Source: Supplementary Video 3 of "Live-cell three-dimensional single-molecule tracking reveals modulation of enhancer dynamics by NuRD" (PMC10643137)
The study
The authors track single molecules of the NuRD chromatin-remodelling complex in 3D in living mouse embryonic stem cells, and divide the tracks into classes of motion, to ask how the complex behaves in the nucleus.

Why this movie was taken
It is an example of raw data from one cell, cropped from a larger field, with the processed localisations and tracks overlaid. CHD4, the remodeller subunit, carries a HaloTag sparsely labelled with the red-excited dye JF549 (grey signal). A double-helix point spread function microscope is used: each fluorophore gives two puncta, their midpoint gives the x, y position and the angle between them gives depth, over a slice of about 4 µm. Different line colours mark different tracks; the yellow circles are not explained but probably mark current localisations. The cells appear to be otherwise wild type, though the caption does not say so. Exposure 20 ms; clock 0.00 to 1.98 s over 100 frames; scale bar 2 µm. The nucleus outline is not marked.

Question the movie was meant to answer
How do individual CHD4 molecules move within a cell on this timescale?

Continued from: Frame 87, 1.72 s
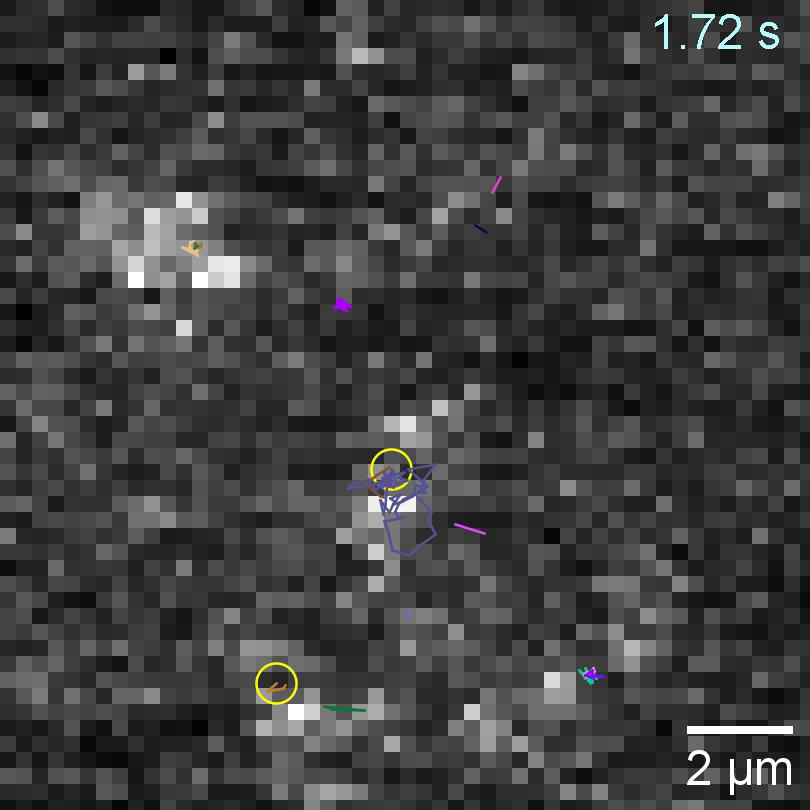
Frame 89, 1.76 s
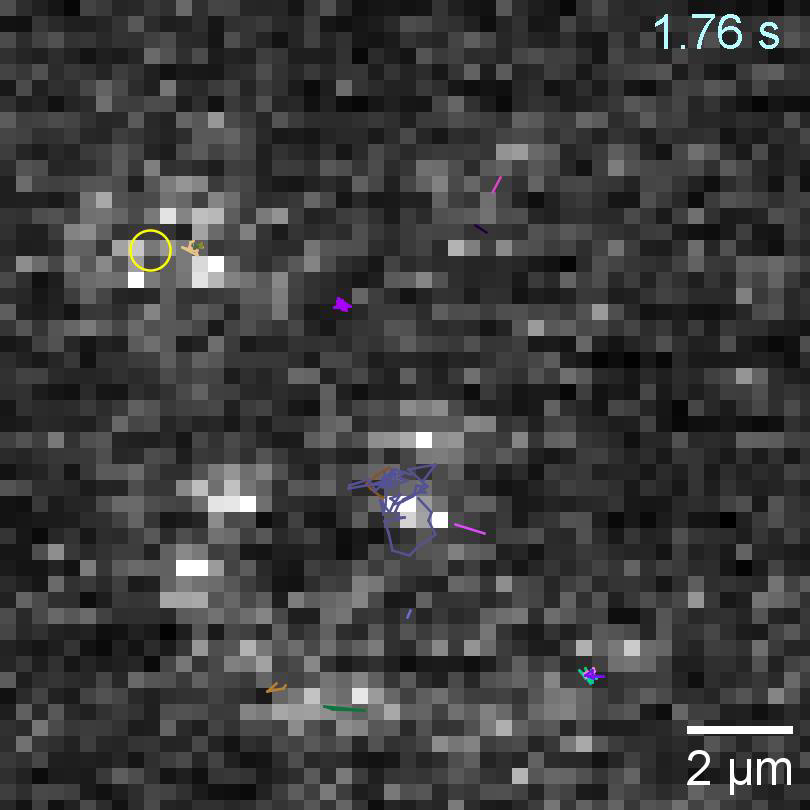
Another CHD4 molecule probably comes into view. At 1.76 s two compact puncta about 1.5 µm apart appear between the mobile molecule and the opposite lower side, where no comparable pair existed 20 ms earlier. Their midpoint lies roughly 3 µm or more from any active track, farther than diffusion would plausibly carry CHD4 in one frame, so a dye recovering from a dark state or a molecule entering the focal slice is more likely. One frame cannot say whether it is bound.

The mobile CHD4 (slate-blue track) stays within about 0.1 µm to 1.74 s, then goes unlocalised while its puncta persist, so it has not left.

Across from the violet track, CHD4 is localised on the old site at 1.74 s, then about 0.7 µm away. Several puncta remain, so two overlapping molecules or mispairing explain this better than release from chromatin.

The lower CHD4 is not localised in these frames, but its two puncta keep their brightness and angle on either side of the site, so it is still there.

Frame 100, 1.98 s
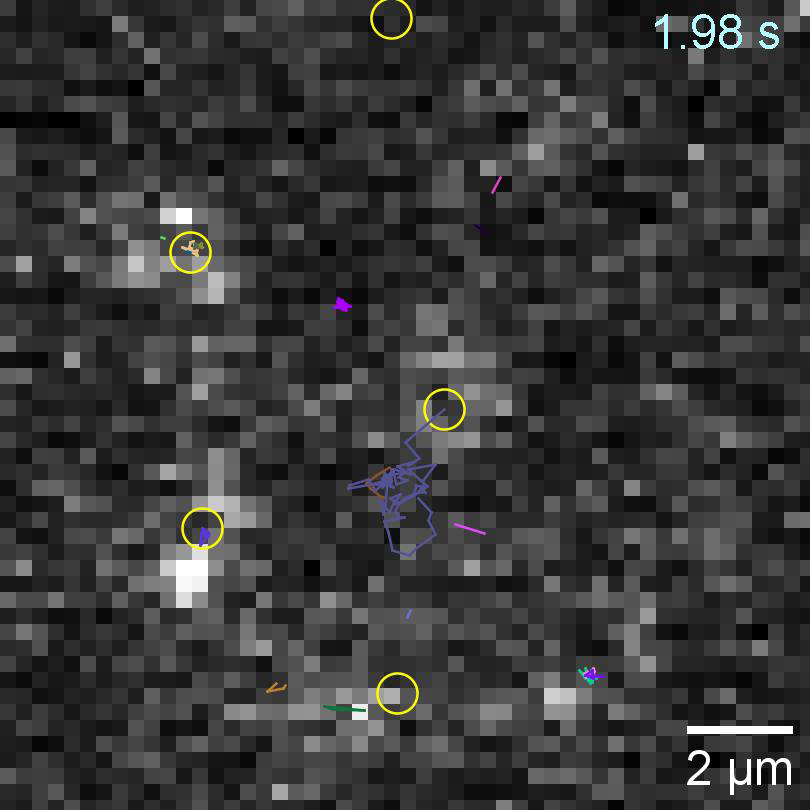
The mobile CHD4 molecule (slate-blue track) leaves its pause region. It stays near the edge of that region until 1.88 s, then ends about 1 µm farther out by 1.98 s, with per-frame steps up to about 0.5 µm, and its signal fades from the old site and reappears, diffuse, around the new one. The tilt of its pair had been changing since about 1.74 s, so it was probably moving in depth as well. Because the signal moves too, diffusion after release from a weak chromatin contact or pocket fits better than position error alone. Its pair is no longer clear after about 1.92 s, however, so the last positions are less certain and a swap to another molecule remains possible.

The newly emitting CHD4 behaves oppositely: its repeated localisations from 1.78 to 1.98 s stay within about 0.3 µm, with its puncta keeping the same tilt, suggesting chromatin association.

The lower CHD4 is localised on its original site at 1.80 s, and its pair still flanks it at the end. Across from the violet track, a position about 0.6 µm away recurs before the old site is localised again, suggesting a neighbouring molecule or repeated mispairing.

Overall, CHD4 molecules in this cell range from steadily confined to intermittently mobile, but 2 s cannot give long binding times.

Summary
CHD4, the ATP-dependent remodeller of NuRD, must find nucleosomes by diffusion and stay long enough to act on them. Here sparse labelling reveals a few molecules with contrasting mobility. One near the lower edge keeps one site, and one depth, for the whole 2 s despite broken tracks, which fits chromatin association. An upper molecule (violet track) stays within about 0.3 µm until its signal vanishes in one frame between 0.42 and 0.44 s, probably by bleaching or blinking. Another, across from it, appears at about 0.7 s and is seen on one spot to the end. Upper-right puncta, rarely localised, also hold still; one of probably two molecules there is lost at about 1.5–1.6 s.

The slate-blue track instead suggests intermittent mobility. It moves from 0.32 s, pauses most tightly around 0.64–0.78 s, moves again with a probable change in depth of about 1 µm, then stays largely local from 0.92 to 1.62 s while shifting position and depth. It makes a wider excursion at 1.64 s and travels about 1 µm outward between 1.88 and 1.98 s. A molecule that starts emitting at 1.76 s remains confined. No remodelling is visible, so the movie reports mobility rather than enzymatic activity.

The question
The movie answers it partly. Over 2 s, CHD4 molecules show at least two behaviours. Most stay within roughly 0.2–0.5 µm, probably on chromatin; their mean squared displacement is flat at about 0.02–0.03 µm² from 20 ms to at least 0.1–0.2 s, and to 0.8 s for the lower molecule, so most of this width is probably localisation error. The slate-blue track takes steps up to about 0.5 µm per frame, and its mean squared displacement climbs from about 0.06 µm² at 20 ms to about 0.5 µm² by 0.2–0.4 s, then levels off. The frames at 0.46, 1.00, 1.58 and 1.98 s show the compact lower site beside the growing slate-blue track; 0.00 s has no tracks. Doubling back gives no sign of directed transport. Binding itself is inferred, and mispaired puncta, missed localisations and overlapping molecules blur individual steps. The overlay trails the images by about one frame and shows no depth values, though the tilt of each pair reports depth changes. One cell and a few tracks cannot give bound fractions or residence times, and fast molecules are probably under-detected.

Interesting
1. The slate-blue track repeatedly lingers in one region, ending only about 1.8 µm from its start after 1.68 s, and its levelling displacement is less than its short steps would predict for free diffusion. CHD4 may rebind locally or be trapped in a nuclear compartment. In yeast, other remodellers switch often between bound and free states, with many contacts lasting under a second [PMC8352589]. Confidence is low to moderate, since molecules may have been swapped. Sparser labelling, 3D tracks compared with simulated diffusion, and a chromatin-binding mutant would test this.

2. The lower site stays occupied at one depth throughout, so some CHD4 associations may outlast 2 s. In a 500 ms movie from the same study, one CHD4 site is localised in 71 of 74 frames over about 36 s, which shows that long occupancy occurs. Confidence is high for persistence of signal here, but lower that it is the same molecule throughout, because exchange could be hidden. Long-exposure, time-lapse tracking corrected for bleaching using histone H2B would test it.

3. The slate-blue molecule's pauses differ in width, from about 0.2 µm at 0.64–0.78 s to about 0.5 by 0.3 µm at 1.22–1.48 s, and its pair tilts differently in each. The narrow pause resembles the steady molecules; the wider one could be looser binding or a confined pocket. Confidence is low, because overlap could suffice. Co-tracking a labelled locus, with immobile-dye controls and ATPase-dead CHD4, would separate these.

